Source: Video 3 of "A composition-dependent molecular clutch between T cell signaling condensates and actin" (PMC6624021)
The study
The authors rebuild, from purified proteins on supported lipid bilayers, the membrane clusters (condensates) that the T cell adaptor LAT forms with its binding partners, together with actin filaments and myosin, and test how the protein mixture affects the clusters' relation to actin. Other parts of the study use Jurkat T cells; this movie is cell-free.

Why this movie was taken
It is the actomyosin condition of a set that also has no-actin and actin-only conditions. TIRF microscopy; green is phosphorylated LAT (pLAT-Alexa488) attached to the bilayer, magenta is rhodamine-labelled actin filaments tethered by the ezrin actin-binding domain. Myosin II (100 nM) and ATP (1 mM) were added before the LAT partners. Five panels, left to right, labelled by the last partner added: Sos1 (with Grb2), pSLP-76 (plus pSLP-76), Nck (plus Nck), N-WASP (plus Nck and N-WASP), WASP (plus Nck and WASP). One frame every 15 s, printed clock 0 to 900 s. Each panel 32 × 32 µm; scale bar 5 µm.

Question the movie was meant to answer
How are pLAT and actin distributed over time, how does any pLAT structure move, and does this differ between mixtures?

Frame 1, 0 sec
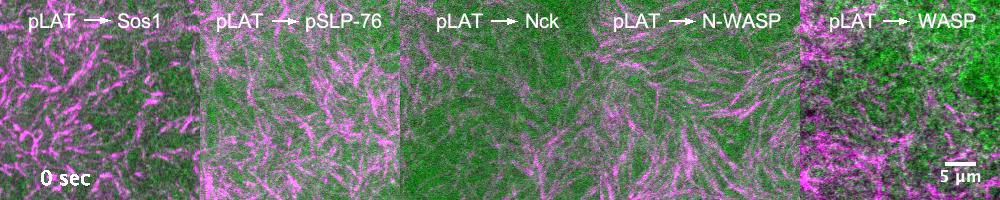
The system is a cell-free model of the signaling layer under a T cell receptor. Phosphorylated LAT sits on a fluid bilayer, free to diffuse, and actin filaments are held just above it by membrane-bound ezrin domains. Grb2 binds LAT's phosphotyrosines through its SH2 domain and Sos1's proline-rich region through its SH3 domains, and this multivalent crosslinking can condense LAT into fluid clusters. pSLP-76 extends the network, Nck docks on its phosphotyrosines, and Nck's SH3 domains recruit N-WASP or WASP. In other work, Nck and the WASP proteins also carry basic regions that can bind filaments. Myosin II, fuelled by ATP, can slide and contract the actin, so the test is which mixtures couple LAT clusters to that moving network and which leave them behind.

At the start, LAT has not condensed: its signal is diffuse, with no discrete clusters in any mixture. Actin forms a spread mesh of curved filaments and probably bundles, sparser in the Nck mixture, not yet gathered into foci. In the WASP mixture LAT is uneven, stronger where actin is sparse. That could be local exclusion or uneven bilayer or illumination, and the close-up is too blocky to call these patches clusters. One frame cannot show whether myosin is already pulling.

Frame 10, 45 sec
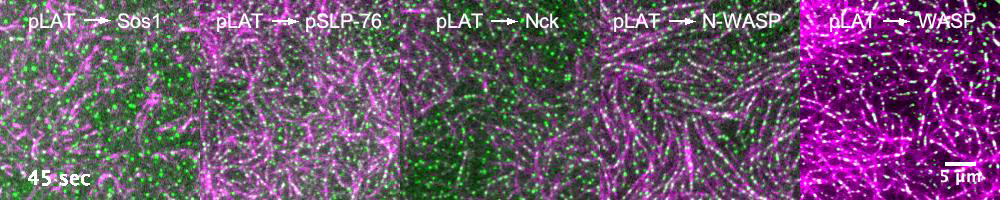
LAT has condensed in all five mixtures, as expected once partners crosslink its phosphotyrosines. The even LAT layer breaks into many small clusters at once, as if nucleating all over the bilayer while draining dispersed LAT around them. WASP clusters are present by 15 s, a few Sos1 clusters by 30 s, and the other three mixtures condense between 30 and 45 s. This order may reflect when partners were added rather than chemistry.

The mixtures already differ in where clusters sit. With N-WASP or WASP, clusters line filaments like beads, and in the WASP mixture some stretch or join along them by 45 s. Basic regions of Nck and the WASP proteins probably hold them there, wetting the filament. Sos1 clusters are rounder and many lie between filaments. pSLP-76 and Nck clusters show both placements, though dense actin makes chance overlap likely with pSLP-76.

Actin shifts modestly but has not gathered into foci, so myosin-driven transport of LAT is not yet evident.

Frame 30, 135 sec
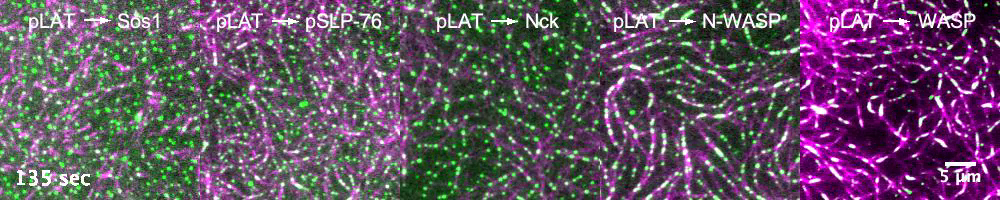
In the WASP mixture, the actin network is now rearranging and carrying LAT with it. Filaments gather into thicker strands and branched junctions. A beaded strand that still bridged the middle of the network at 90 s is gone by 120 s, and the gap there widens by 135 s. Elongated LAT clusters shift and turn with their filaments, while a round cluster away from actin stays nearly in place. Myosin II probably supplies the pull, since the WASP network in the companion movie without myosin keeps its layout far better, although clusters crosslinking filaments could also help bundle them.

The N-WASP network rearranges almost as much. Its dense mesh thins into fewer, cleaner curved bundles, and LAT beads drop by about a third in number as some brighten and draw out into rods. Neighbouring fluid clusters probably fuse and spread along the filaments that hold them.

The Nck network also reshapes. Its clusters become fewer and brighter and stay mostly round, but many now sit in rows: about half have a filament running on beside them, twice what chance placement gives. Nck alone therefore seems able to couple LAT to actin, probably through its basic region.

Sos1 clusters change little in number or size, and their placement stays close to chance. In the pSLP-76 mixture, actin dims and slightly more clusters than chance lie along filaments, so loose contact remains possible.

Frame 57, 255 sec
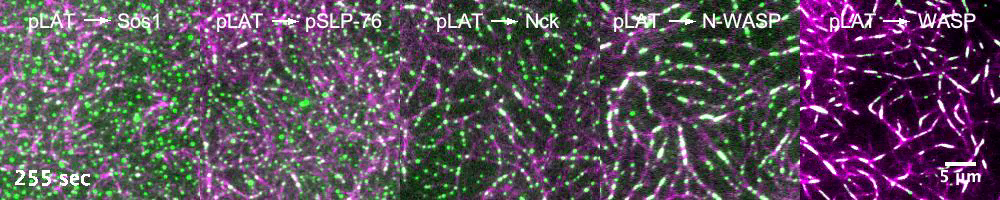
In the WASP mixture, the network is being pulled taut with LAT still attached. A bowed, beaded strand straightens, and a U-shaped pair of LAT-coated filaments closes into a crossed junction between 180 and 210 s. Fainter filaments clear from the gaps, while a small round cluster off the filaments barely moves. Myosin II tension probably straightens these strands, with LAT clusters perhaps zipping neighbouring filaments together.

The N-WASP network keeps rearranging on a similar scale: its bundles bend and converge, and their rods shift with them. LAT clusters fall by nearly another third as beads join into longer rods, so LAT follows this network too.

The Nck mixture keeps its rows along filaments and now adds a few short, bright rods on clearer strands. Most of its clusters stay round, and they too become fewer. Clusters that hold to moving filaments probably meet and fuse, because in the companion movie without myosin Nck clusters dwindle much less over the same interval.

Sos1 clusters stay round, many off actin, and do not measurably grow. pSLP-76 clusters also stay mostly round amid blurred actin, without organised transport.

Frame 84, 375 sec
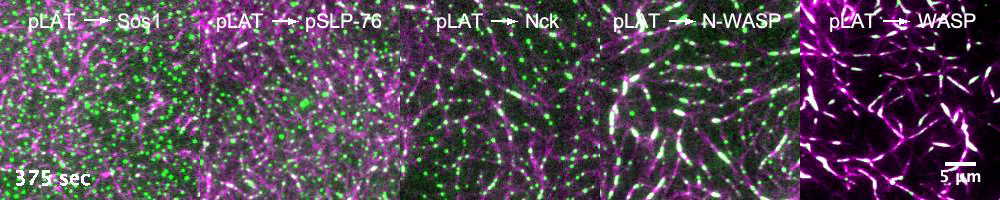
In the WASP mixture, LAT moves as cargo of the contracting network. A rod on the strand across the upper network is pulled about 2 µm away from its neighbour, mostly between 285 and 330 s, then stops, while a small round cluster beside it stays put. The gap that opens shows little actin, so the strand probably slipped or parted under myosin II tension. Nearby, two LAT rods on converging filaments meet at about 315 s and have joined into one thick, bent body by 375 s. Filament motion can therefore drive cluster coalescence. A beaded side strand also straightens by 375 s toward the crossed junction.

The N-WASP network changes to a similar extent but in another style: the arched bundle loses its smooth curve and its rods shift and thicken, as if bundles were bending and drawing together rather than parting.

Nck clusters keep a mixed state, with short rods and rows of round clusters on filaments and other round clusters elsewhere. Sos1 and pSLP-76 clusters stay mostly round and nearly in place while their actin changes only modestly, so they show no organised transport.

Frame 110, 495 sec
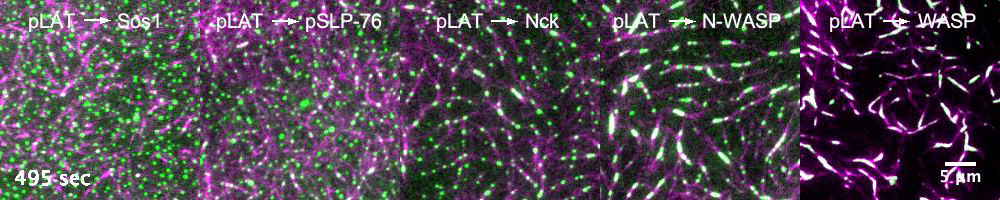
In the WASP mixture, the network keeps contracting in small local steps, and LAT rods merge where filaments draw them together. A short LAT rod touches a longer neighbour by about 435 s, and by 495 s the two form one bent body. Two angled rods also close into a V. The crossed junction changes fastest between 450 and 480 s: its trailing arm parts by 465 s, the LAT at the arm's far end curls back, and a rod beside the junction swings upright to meet the remaining strand. A small round cluster off the filaments stays put, so these movements follow actin rather than drift of the bilayer. Curling at the freed end suggests an arm that was under myosin II tension and let go. The persistent bends and V shapes suggest that filament adhesion keeps merged LAT from rounding up.

Rearrangement has slowed in both mixtures with a WASP protein; N-WASP rods shift slightly and stay in rows along their bundles. Nck keeps its mix of rods and round clusters. Sos1 and pSLP-76 clusters change little, and the largest pSLP-76 cluster stays in place.

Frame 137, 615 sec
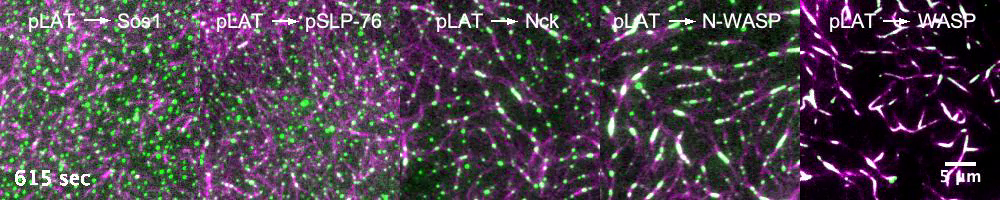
The WASP network has broken into short, separate LAT-coated pieces, and it now contracts in brief local jumps. By 510 s, a bent LAT body loses its trailing arm and becomes shorter and thicker, probably because its filament slid or was released and the fluid LAT drew in with it. A nearby strand parts by about 540 s, leaving LAT at both ends of the gap. Between 525 and 540 s, the V's neighbouring rod joins it to make a three-armed body. Little then changes until after 585 s, when two converging rods below it rearrange into a hooked Y. This stop-and-go pattern suggests myosin II tension building and releasing, with LAT adhesion helping to hold new junctions. Several isolated rods barely move, probably because they have lost connection to the pulling network.

N-WASP rods keep their rows with only small shifts. Nck clusters remain mixed, while Sos1 and pSLP-76 clusters stay mostly round, without organised transport.

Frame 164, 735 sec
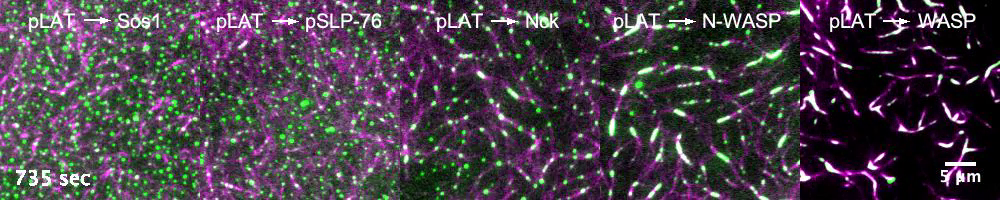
In the N-WASP mixture, actomyosin contraction resumes in one local burst and drives LAT fusion. Between 615 and 630 s, a LAT rod slides about 2 µm along its bundle into the next rod, and the two become one long body. By 675 s this body has shortened and thickened, as a fluid condensate would when surface tension draws it in or its filaments slide together. A pair of touching clusters on the same bundle fuses into a rod and creeps almost 2 µm toward that body, nearly meeting it by 735 s. Convergence from both sides suggests local shortening of the bundle, probably by myosin II, rather than bilayer drift, since rods on a neighbouring bundle barely move.

Most WASP pieces keep their places, but a few still reshape: a branched body takes in a short neighbouring rod at about 630-645 s, the hooked Y draws in its arms to a compact triangle, and a forked body slides and bends after 690 s. The network is broken up but not fully spent.

In the Nck mixture, one actin bundle splits into two strands from about 615 s; one curls up and shortens by 705 s with its LAT clusters, so Nck networks also contract with LAT attached. Sos1 and pSLP-76 clusters remain round and nearly stationary.

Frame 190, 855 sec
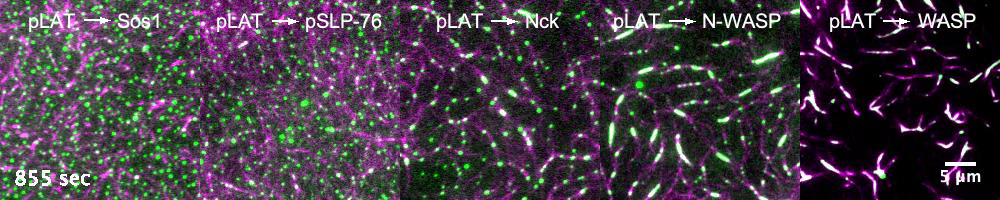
The N-WASP contraction burst reaches its end: the two LAT bodies that had nearly met now fuse. They touch by about 795 s, form one continuous rod by 810 s, and the curved rod then straightens and shortens by 840 s while other rods mostly keep their rows. This is the order expected if a shortening bundle brings fluid condensates together and surface tension or filament tension then draws the product in.

In the WASP mixture, one more jump breaks the stillness. Between 750 and 765 s, the forked body and a separate LAT rod a few micrometres away come together and merge, probably because a filament linking them was reeled in. Other pieces stay bent and LAT-coated with small reshaping. Lost connections and spent tension probably explain how little else moves, although falling ATP could contribute.

The Nck network is still changing more than either of these. LAT rods along one strand draw closer together and pivot, most abruptly between 825 and 840 s, which suggests the strand is shortening with LAT attached.

Sos1 clusters stay round and hold almost the same pattern, and the bent actin bundle among them also stays put. Because actin here moves so little, stationary clusters are weak evidence of uncoupling; their near-chance placement says more. pSLP-76 clusters likewise stay round and in place.

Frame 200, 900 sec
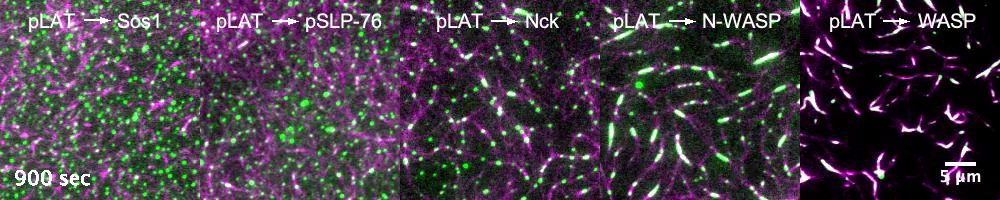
Most mixtures end the movie nearly as they were at 855 s, so their arrangements are stable on this timescale. N-WASP rods keep their rows along bundles, and the WASP fragments stay bent and LAT-coated, probably held by adhesion to filaments that no longer transmit much pull. The Nck mixture is the exception. Between 885 and 900 s, two neighbouring LAT rods turn abruptly, one toward lying across its former axis and the other upright and divided into two lobes, as their filaments shift. Such a joint turn fits rods held on moving actin better than free diffusion, so some pull, probably from myosin II, persists here. Sos1 and pSLP-76 clusters remain round and in place.

Over 15 minutes, LAT condensed in every mixture, but composition set its relation to actin: mostly round clusters near chance placement with Sos1 and only slightly better aligned with pSLP-76, round clusters in rows with some rods on Nck's moving filaments, and rods that move and fuse with filaments with N-WASP and WASP. This fits filament binding through Nck and the WASP proteins. In the companion movie without myosin, Nck, N-WASP and WASP clusters still align, but their networks move far less, which points to myosin as the mover rather than the glue.

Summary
Multivalent partners crosslink phosphorylated LAT on a fluid bilayer into condensates, and the partner mixture sets how these relate to nearby actin. LAT starts diffuse at 0 s and condenses in every mixture by 45 s. WASP clusters line filaments at once, and N-WASP and Nck clusters do so clearly by 135 s, probably held by basic regions of Nck and the WASP proteins. From 45 to 375 s the Nck, N-WASP and WASP networks all rearrange with LAT attached, and their clusters become fewer. WASP strands straighten, part and clear gaps, and rods meet and join from about 315 s; by 615 s the network is in short LAT-coated pieces that change only in local jumps, the last large one at 750–765 s. N-WASP bundles bend and coarsen, slow after 375 s, then draw rods together in a local burst: fusion at 615–630 s and again by 810 s. Nck clusters stay mostly round, in rows with some rods, and still shift at 900 s. Sos1 and pSLP-76 clusters stay round, nearly in place and close to constant in size. WASP and N-WASP have nearly settled by 900 s, perhaps through lost connections, spent tension or falling ATP.

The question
LAT's distribution clearly depends on the mixture. At 135 s, filaments run on beside about two thirds of WASP clusters and over half of N-WASP and Nck clusters, against a quarter expected by chance; Sos1 is near chance and pSLP-76 only a little above it. LAT moves with actin in the WASP, N-WASP and Nck mixtures, fastest before 375 s and at similar overall rates, then in isolated bursts. Sos1 and pSLP-76 show no organised transport, but their actin moves least, so stillness alone is weak evidence of uncoupling. The companion movie without myosin shows the same alignment with Nck, N-WASP and WASP but much less network motion, so binding does not need myosin and transport probably does. In the companion movie of a strongly contracting network, N-WASP and most WASP clusters gather into actin foci while Sos1 clusters stay dispersed, which supports the coupling. One field per mixture shows no variability.

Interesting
1. N-WASP clusters fall from about 220 at 45 s to 70 at 495 s and form longer rods. The companion movie without myosin shows similar coarsening, so myosin is not required. Nck differs: clusters fall by about 60% by 900 s here but only about 20% without myosin, so moving filaments may bring them together. The counts are clear, the mechanism uncertain (fusion, or large clusters growing at small ones' expense). Faster imaging and bleaching half a rod would separate these.

2. Merged WASP clusters stay bent or branched for minutes instead of rounding, while a fused N-WASP body straightens and shortens within about 30 s of 810 s. Adhesion may outweigh surface tension, or the WASP condensate may be less fluid. Moderately sure of the shapes, unsure of the cause. Severing actin and measuring LAT recovery after bleaching would test it.

3. WASP actin ends as LAT-coated fragments, and its signal drops by about four fifths from 45 to 900 s; N-WASP actin drops by almost half but keeps its bundles. Without myosin both networks stay intact and lose little signal. In other work, myosin motor forces fragment filaments (PMC7948409), so condensates may crosslink filaments enough for myosin to tear them. Bleaching under different exposure and different starting actin could also contribute. Low confidence; match actin and exposure, titrate WASP and N-WASP, and inhibit myosin.

